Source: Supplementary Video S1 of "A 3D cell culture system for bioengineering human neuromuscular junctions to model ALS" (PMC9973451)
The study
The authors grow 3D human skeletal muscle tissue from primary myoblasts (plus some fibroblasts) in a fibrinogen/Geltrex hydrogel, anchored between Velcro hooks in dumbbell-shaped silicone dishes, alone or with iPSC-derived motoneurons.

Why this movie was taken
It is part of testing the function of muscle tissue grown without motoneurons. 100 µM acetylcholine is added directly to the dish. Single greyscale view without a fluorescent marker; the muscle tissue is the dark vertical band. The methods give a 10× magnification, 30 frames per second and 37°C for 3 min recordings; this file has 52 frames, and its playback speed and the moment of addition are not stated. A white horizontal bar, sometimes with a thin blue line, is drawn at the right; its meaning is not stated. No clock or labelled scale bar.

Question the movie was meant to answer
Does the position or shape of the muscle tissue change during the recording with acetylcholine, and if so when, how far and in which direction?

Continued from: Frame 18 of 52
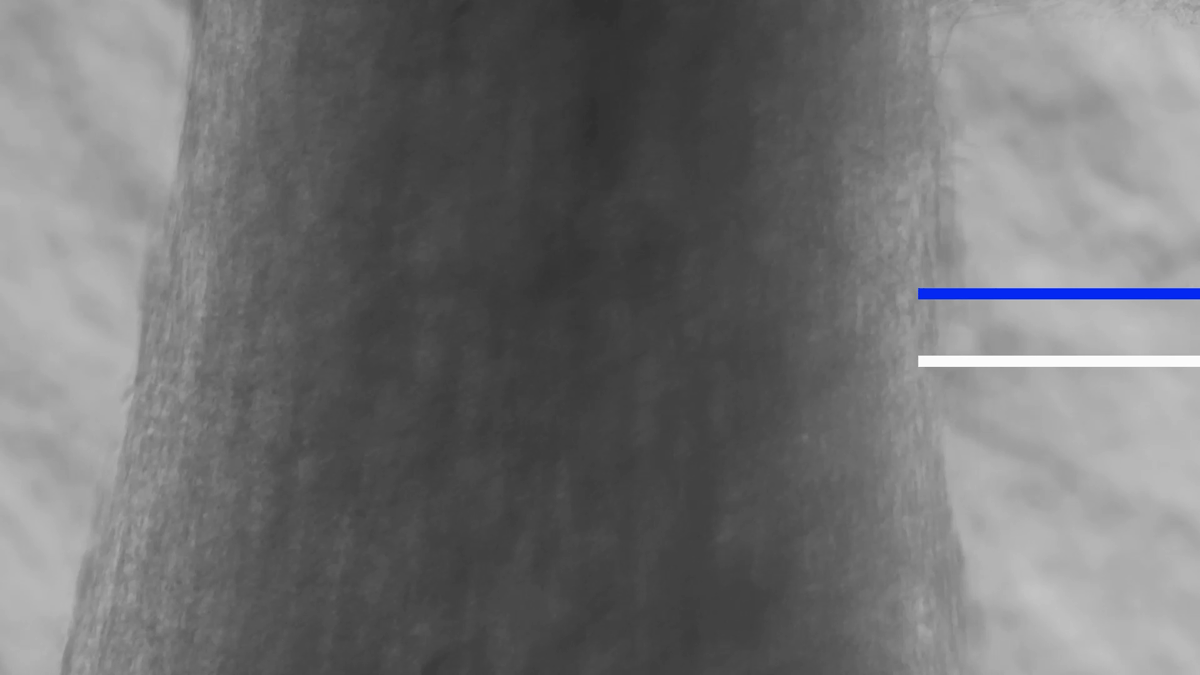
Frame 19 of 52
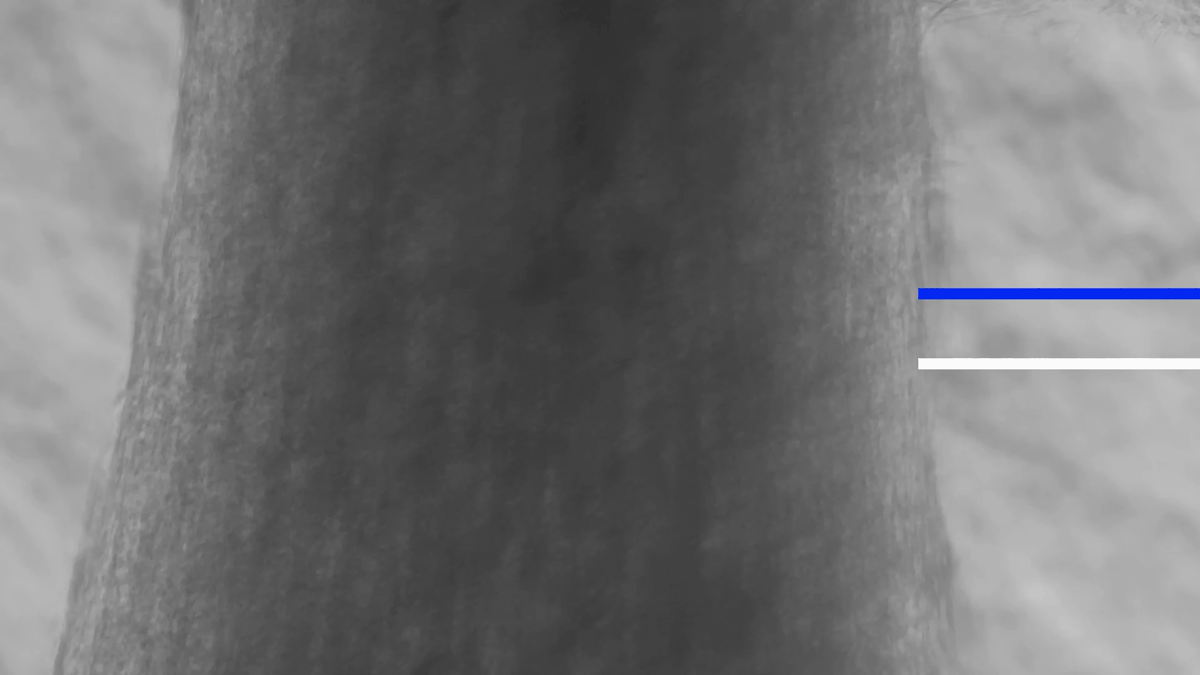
The muscle tissue keeps drifting sideways without swinging back, and its pull toward the wide end has almost stopped. Core landmarks and both margins move together by about 1–1.5% of the band's width away from the side carrying the marker lines, and by roughly 0.5% toward the wide end. The white bar edges the same way by slightly less.

The local contraction continues to ease. Landmarks in this segment are now only a little over 2% closer along the axis than before the disturbance, and they are drawing together across the band. The segment is therefore lengthening and narrowing again while it is still being carried.

That combination suggests that myotubes here relax earlier than those beyond the wide end, which probably still hold tension. Uneven force across the band, or straightening of a bow, would turn part of it into sideways motion. The loose threads beside the narrow end also keep shifting, so slow fluid movement is not excluded.

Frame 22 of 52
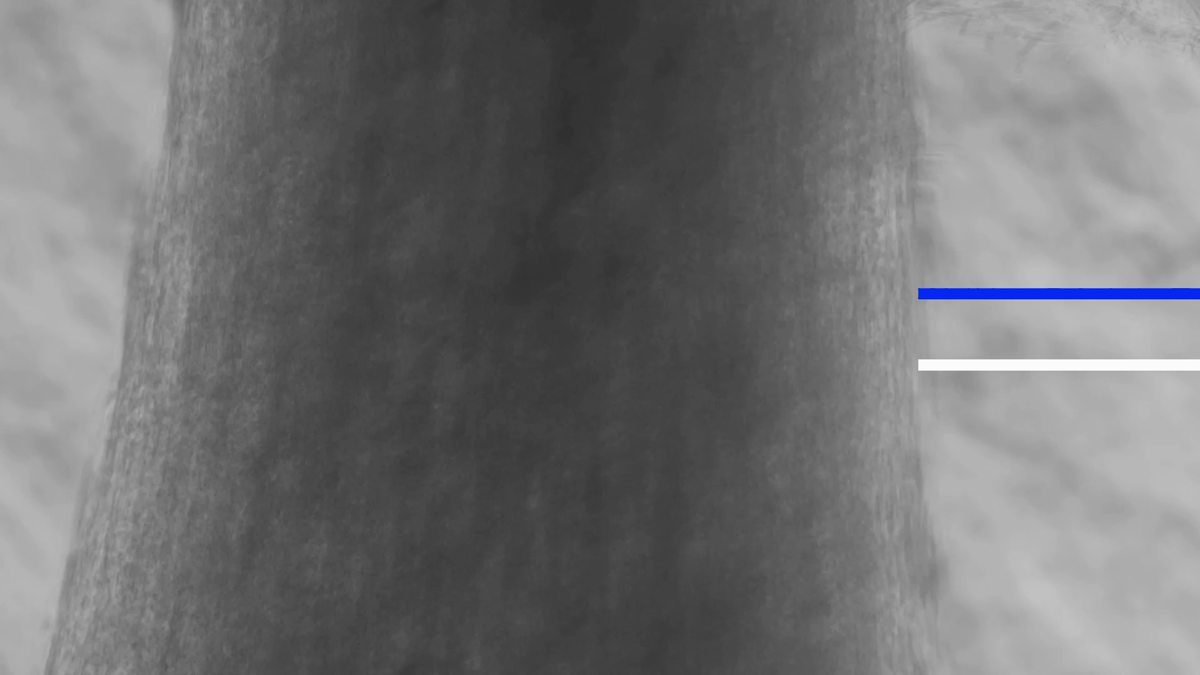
The muscle tissue reaches its farthest point toward the wide end at about frame 21 and then stops moving along its axis. Its landmarks now lie about 15% of the band's width from where they started. Frame 20 repeats frame 19, so this interval holds two steps. Over them the core drifts about 2% away from the marker-line side, slowing slightly, and one margin moves less than the core.

The segment keeps lengthening while it is held there. Its axial shortening has fallen to about 1%, although its landmarks still sit several percent farther apart across the band than at the start. Myotubes in this segment have probably lost most of their contraction, while net pull from outside, or a slow gel that has not yet recoiled, holds it in place.

The pale, streaky border on the marker-line side appears broader and sharper. With the core moving farther sideways than one margin, this fits slight rolling, though a change in focus could do the same. Loose threads beside the narrow end extend farther into view, so moving fluid may still contribute.

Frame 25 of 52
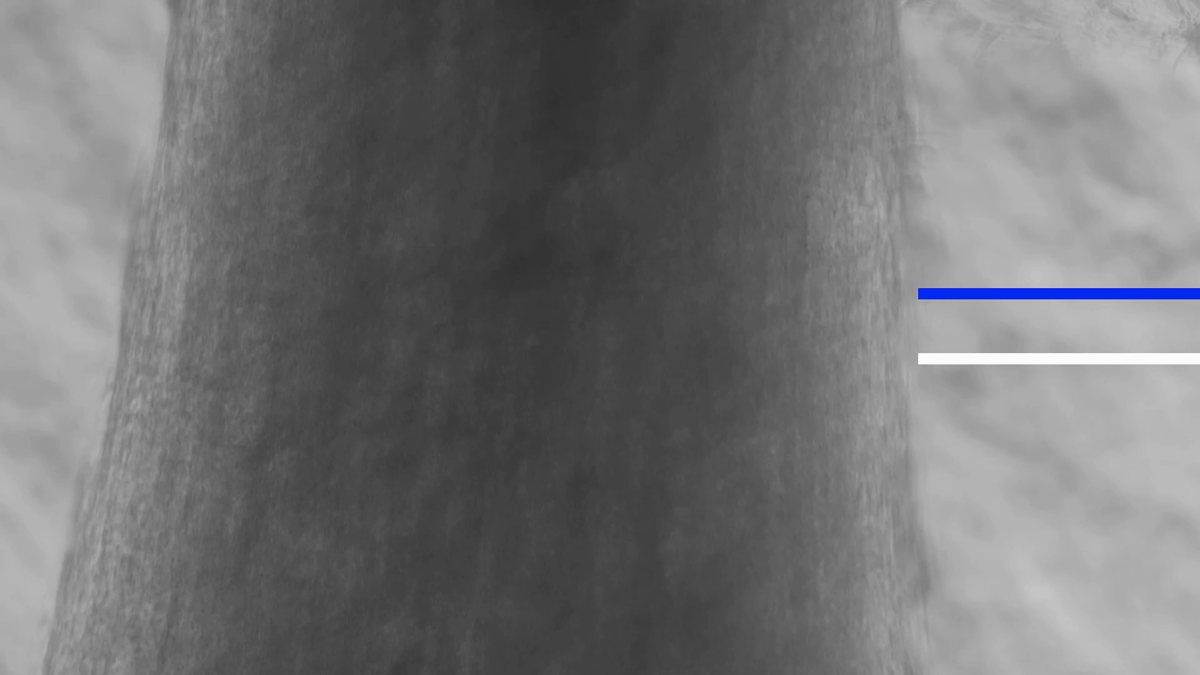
The muscle tissue starts to slide back toward the narrow end, the first reversal since its sustained pull toward the wide end. The return begins between frames 22 and 23 and gathers speed with each step, reaching about 1.4% of the band's width in total. The white bar barely moves until the last step, so it registers the reversal late.

By now the segment has regained its length: the axial shortening present since the early disturbance has disappeared. It is also narrowing, with landmarks still about 3% wider apart across the band than at the start. The local contraction is therefore over before most of the displacement has been given back.

Myotubes toward the wide end are probably easing their pull as well, letting the stretched tissue recoil. Receptor desensitisation, acetylcholine breakdown or calcium re-uptake could each cause this, but rising force toward the narrow end or fluid movement could look the same. The segment still drifts about 1% farther from the marker-line side, more slowly with each step, so the sideways shift has not yet turned.

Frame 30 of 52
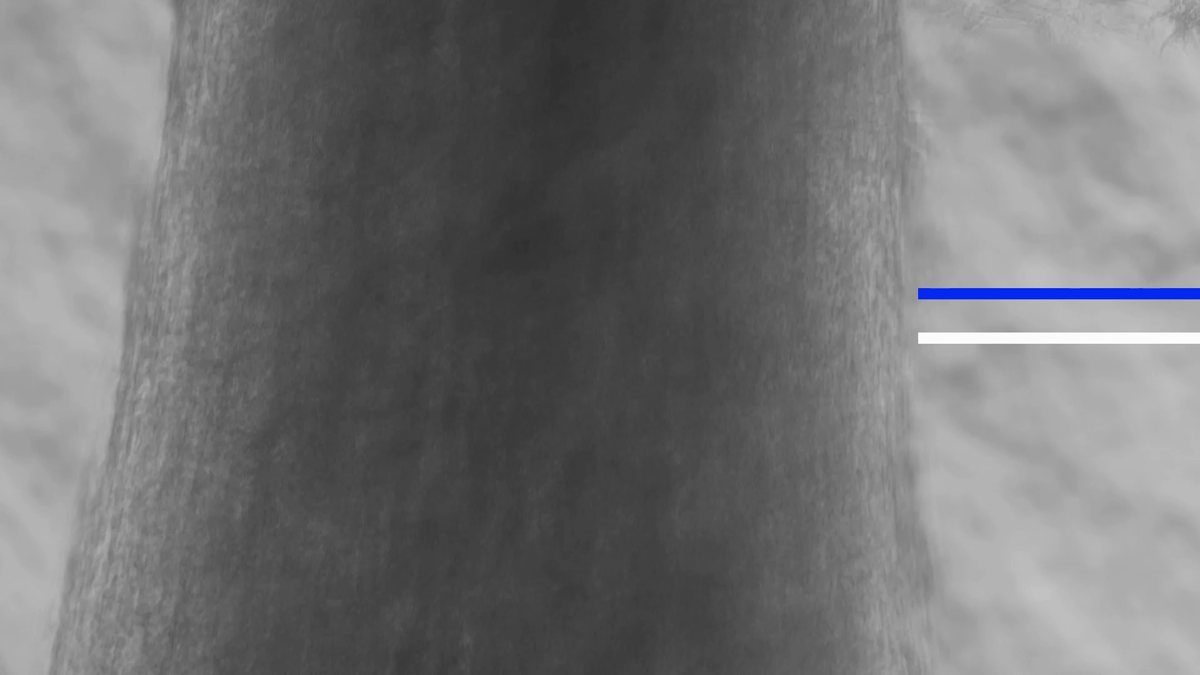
The muscle tissue is recoiling toward the narrow end at a nearly steady pace. Landmarks in the core and along both sides move back together by about 2.4% of the band's width. Frame 26 repeats frame 25, so there is no pause, and the four real steps are similar, with the last a little smaller. The white bar loses about a third of its separation from the blue line.

The sideways shift turns round during this interval: the core first stops drifting away from the marker-line side and then starts back toward it. Length along the axis no longer changes, while the last of the broadening keeps easing. The segment is therefore being carried back almost without deforming.

This suggests that net pull from outside the segment is falling, probably as myotubes there desensitise or pump calcium back into the sarcoplasmic reticulum, and that the stretched matrix draws it home. The nearly fixed surroundings argue against a stage shift, but loose threads beside the narrow end still rearrange, so decaying fluid flow could contribute. Most of the displacement remains.

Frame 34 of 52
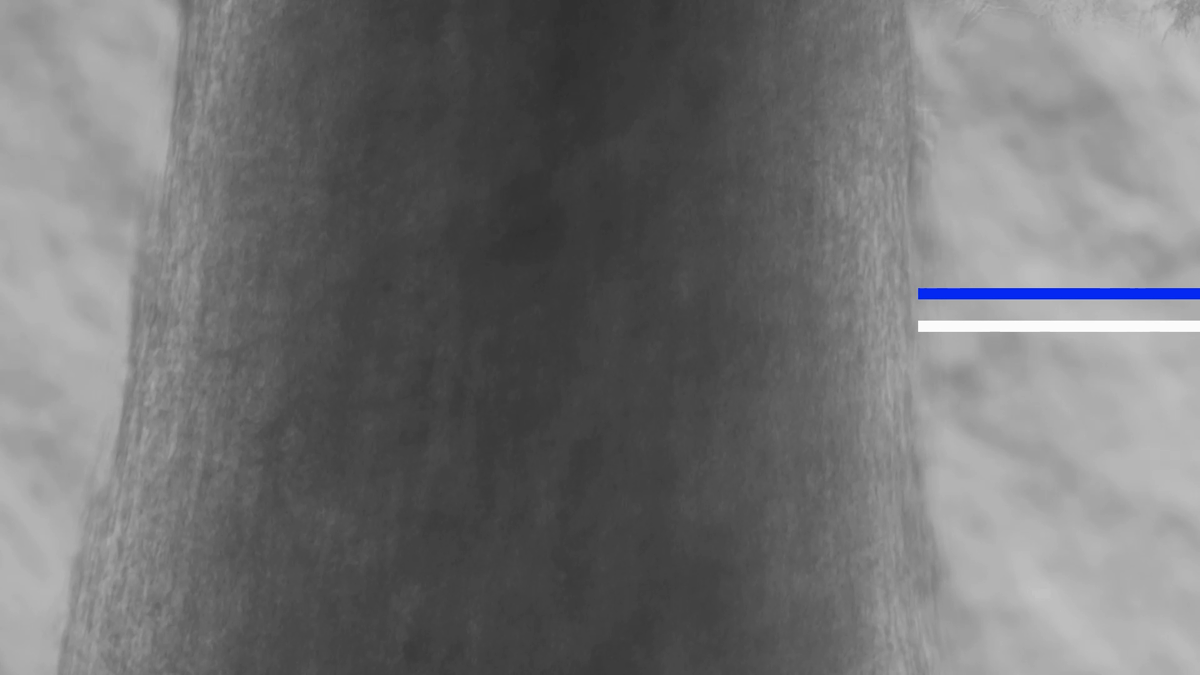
The muscle tissue keeps returning toward the narrow end, and its sideways shift is now clearly unwinding along with the axial one. Landmarks across the core and both margins slide together by roughly 1.4% of the band's width. Frame 32 repeats frame 31, so this is three real steps of similar size, the last slightly smaller, and the tissue does not pause. The white bar loses about a quarter of its remaining separation from the blue line.

The segment also moves about 1% toward the marker-line side, evenly across the interval, and its shape along the axis no longer changes. Axial and sideways return together fits one cause: as net pull on the segment falls, the stretched matrix and the tissue beyond the narrow end draw it back. Receptor desensitisation or calcium re-uptake would probably underlie that fall, though neither is visible here.

The surroundings stay nearly fixed, so the stage is not moving. The loose threads withdraw toward the narrow end too, so viscoelastic settling after fluid flow is not excluded.

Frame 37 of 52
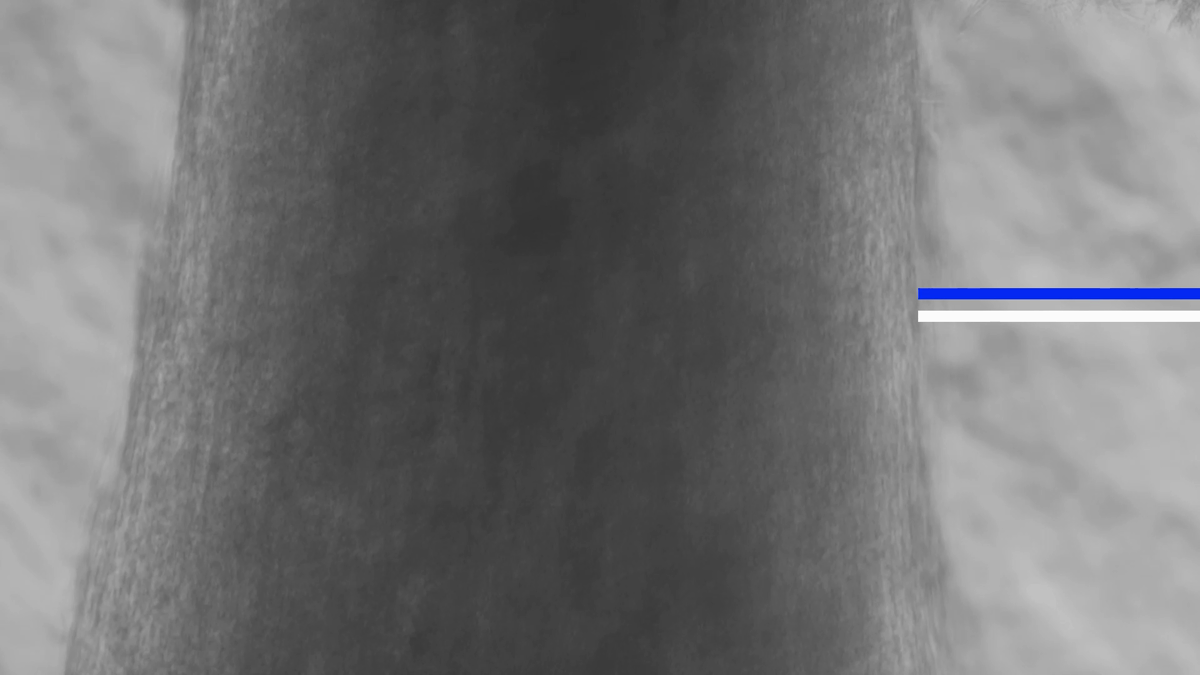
The muscle tissue keeps returning, and its axial and sideways returns run together. Landmarks in the core and along both margins shift about 1% of the band's width toward the narrow end and nearly as far toward the marker-line side, without further change in shape. The white bar loses nearly a third of its remaining separation from the blue line.

The return is slowing: each step is about a quarter smaller than those of the previous interval. That is what a passive recoil does as the restoring force runs down, so these frames give no sign that active tension is still falling. The myotubes may already have relaxed, leaving the stretched matrix to draw the segment back through a viscous gel. A pull that fades slowly as receptors desensitise or calcium is cleared would look the same.

Residual flow remains possible. The tissue is still far from its reference position.

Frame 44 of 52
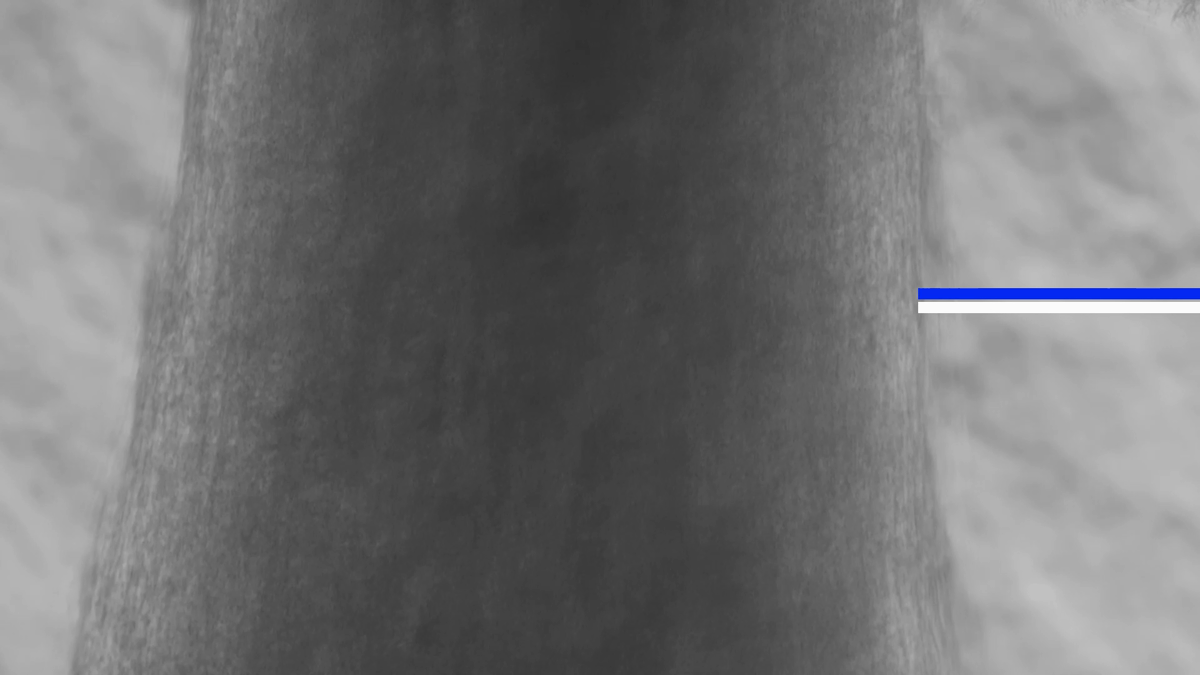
The muscle tissue continues to return toward the narrow end, more slowly again. Core landmarks and both margins shift about 1% of the band's width that way and about 0.8% toward the marker-line side. Frames 38 and 44 repeat the frames before them, so the tissue neither pauses nor stops; its five real steps shrink gently, averaging about 60% of those in the previous interval. The shape of the segment does not change.

A smoothly decaying return without deformation is what a viscoelastic tissue should show once little active pull remains, so it says little about the myotubes themselves. The white bar has about a fifth of its peak separation left, but the tissue's own landmarks still lie about 7–8% of the width from where they started, roughly half the peak displacement. The bar moved less than the tissue during the early frames, so it overstates the recovery.

The remaining offset may be residual active tension, slow creep of the fibrin matrix or a new resting position. Nearly fixed surroundings still argue against stage movement.

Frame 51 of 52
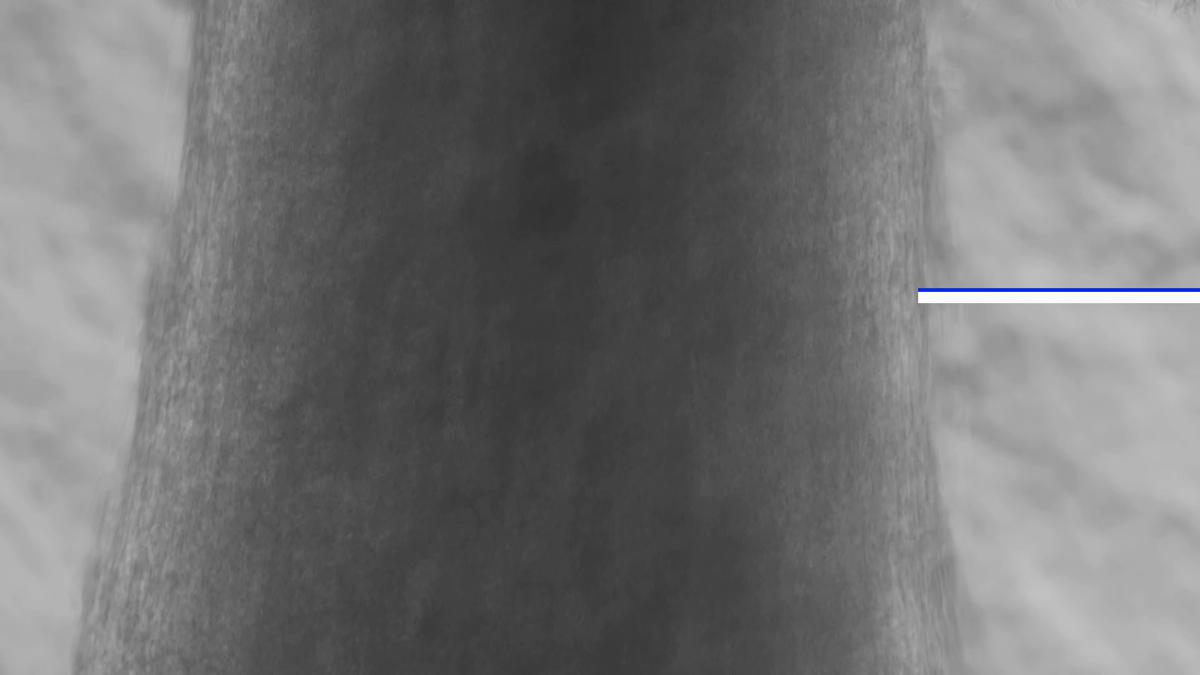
The muscle tissue is still creeping toward the narrow end but has recovered only a little over half of its axial displacement. Landmarks move back about 0.9% of the band's width and about 0.3% toward the marker-line side, in small, almost equal steps; frame 50 repeats frame 49, so nothing paused or accelerated. The white bar is left with about 5% of its peak separation, but core landmarks still lie nearly 7% of the width from their starting place, against about 15% at the peak.

The local shortening is fully recovered, because landmark spacing along the axis matches the start; spacing across the band is within about 1%. Shape has therefore returned while position has not. That fits myotubes in this segment having contracted and relaxed, with the band as a whole left shifted between its anchors by residual tension elsewhere, slow creep of the fibrin gel or slippage at an anchor.

An acetylcholine-driven contraction is probable, but without a vehicle control a passive response to added fluid remains possible.

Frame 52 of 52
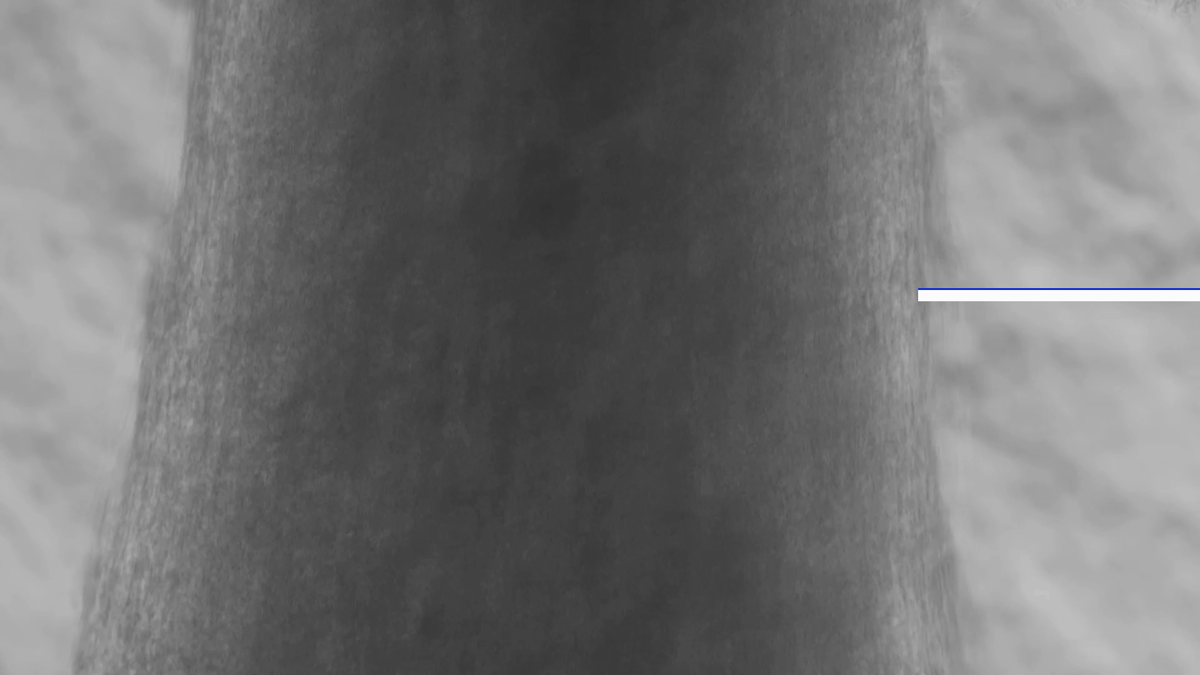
The muscle tissue ends the movie still displaced toward the wide end, with no new contraction. In this last step it creeps less than 0.2% of the band's width toward the narrow end, the same small step as in the frames before, so the return is unfinished but very slow. The white bar now covers most of the blue line, which suggests full recovery, yet core landmarks lie about 6–7% of the width from their starting place and about 2% farther from the marker-line side. The surroundings match the first frame, so this is a real shift of the tissue.

Its length along the axis has recovered, so the myotubes in this segment have probably relaxed. The remaining offset could be tension still held elsewhere in the band, slow viscoelastic recovery of the gel, or a shift at an anchor. Desensitised receptors or cleared calcium could both leave the muscle quiet even if acetylcholine remains in the dish, but neither is measured here. A second dose after washout, or a receptor blocker, would separate a receptor-driven contraction from passive movement after fluid addition.

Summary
The tissue is a band of human muscle cells in a fibrin-based gel, held under tension at both ends. With no motoneurons present, acetylcholine should open nicotinic receptors on the myotubes, trigger calcium release and make them pull, but neither step is visible here. In other human muscle microtissues, acetylcholine added directly to the well gives calcium transients (PMC7181829).

The file gives no clock, and from frame 13 on every sixth frame repeats the one before, so apparent pauses are not real. The tissue was still through frame 8. In frames 9–11 the surroundings were disturbed, probably by added fluid, and the silhouette jumped while the tissue barely travelled. By frame 12 the segment was about 4% shorter and several percent broader, and it held this through frame 16 before regaining its length by frame 25. It slid toward its wide end from frame 12, peaking near frame 21, then slowly slid part of the way back without deforming. Myotubes here probably contracted and relaxed, while stronger or longer pull beyond the wide end carried the segment. A passive response to added fluid remains possible.

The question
Largely answered for position and shape, not for cause. Position: tissue landmarks slid toward the wide end from frame 12 to about frame 21, reaching about 15% of the band's width. They began returning between frames 22 and 23, and at frame 52 still lay 6–7% from their start. Sideways, the band moved about 5–6% toward the marker-line side by frame 13, swung to about 6% on the other side by frames 25–27, and ended about 2% there. Shape: axial shortening of about 4% with broadening, from frames 10–12 to about frame 25. The white bar follows the axial motion only roughly and suggests almost complete recovery because it missed part of the early slide. The moment of addition is unmarked and no vehicle control is shown.

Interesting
1. The local shortening was over by frame 25, while the displacement peaked at about frame 21 and outlasted it. Regions of the band may contract for different times, or the gel may recoil slowly. The order is fairly certain, its cause is not. Imaging the whole band with calcium and force recording would test it.

2. Shape recovered along the axis but position did not: about 6–7% axial and 2% sideways offset remained, and the tissue was still creeping. Residual tension elsewhere, gel creep or anchor slippage could cause this. I am confident of the offset. Following both anchors through washout and a second dose would test it.

3. The segment shortened along one axis while broadening across the other, which a stage shift or magnification change cannot do. Rolling or tilting could still exaggerate it. Desensitisation, in which receptor current falls although acetylcholine stays bound (PMC8366537), could explain the relaxation. A vehicle control, a nicotinic blocker and beads in the gel would test both points.

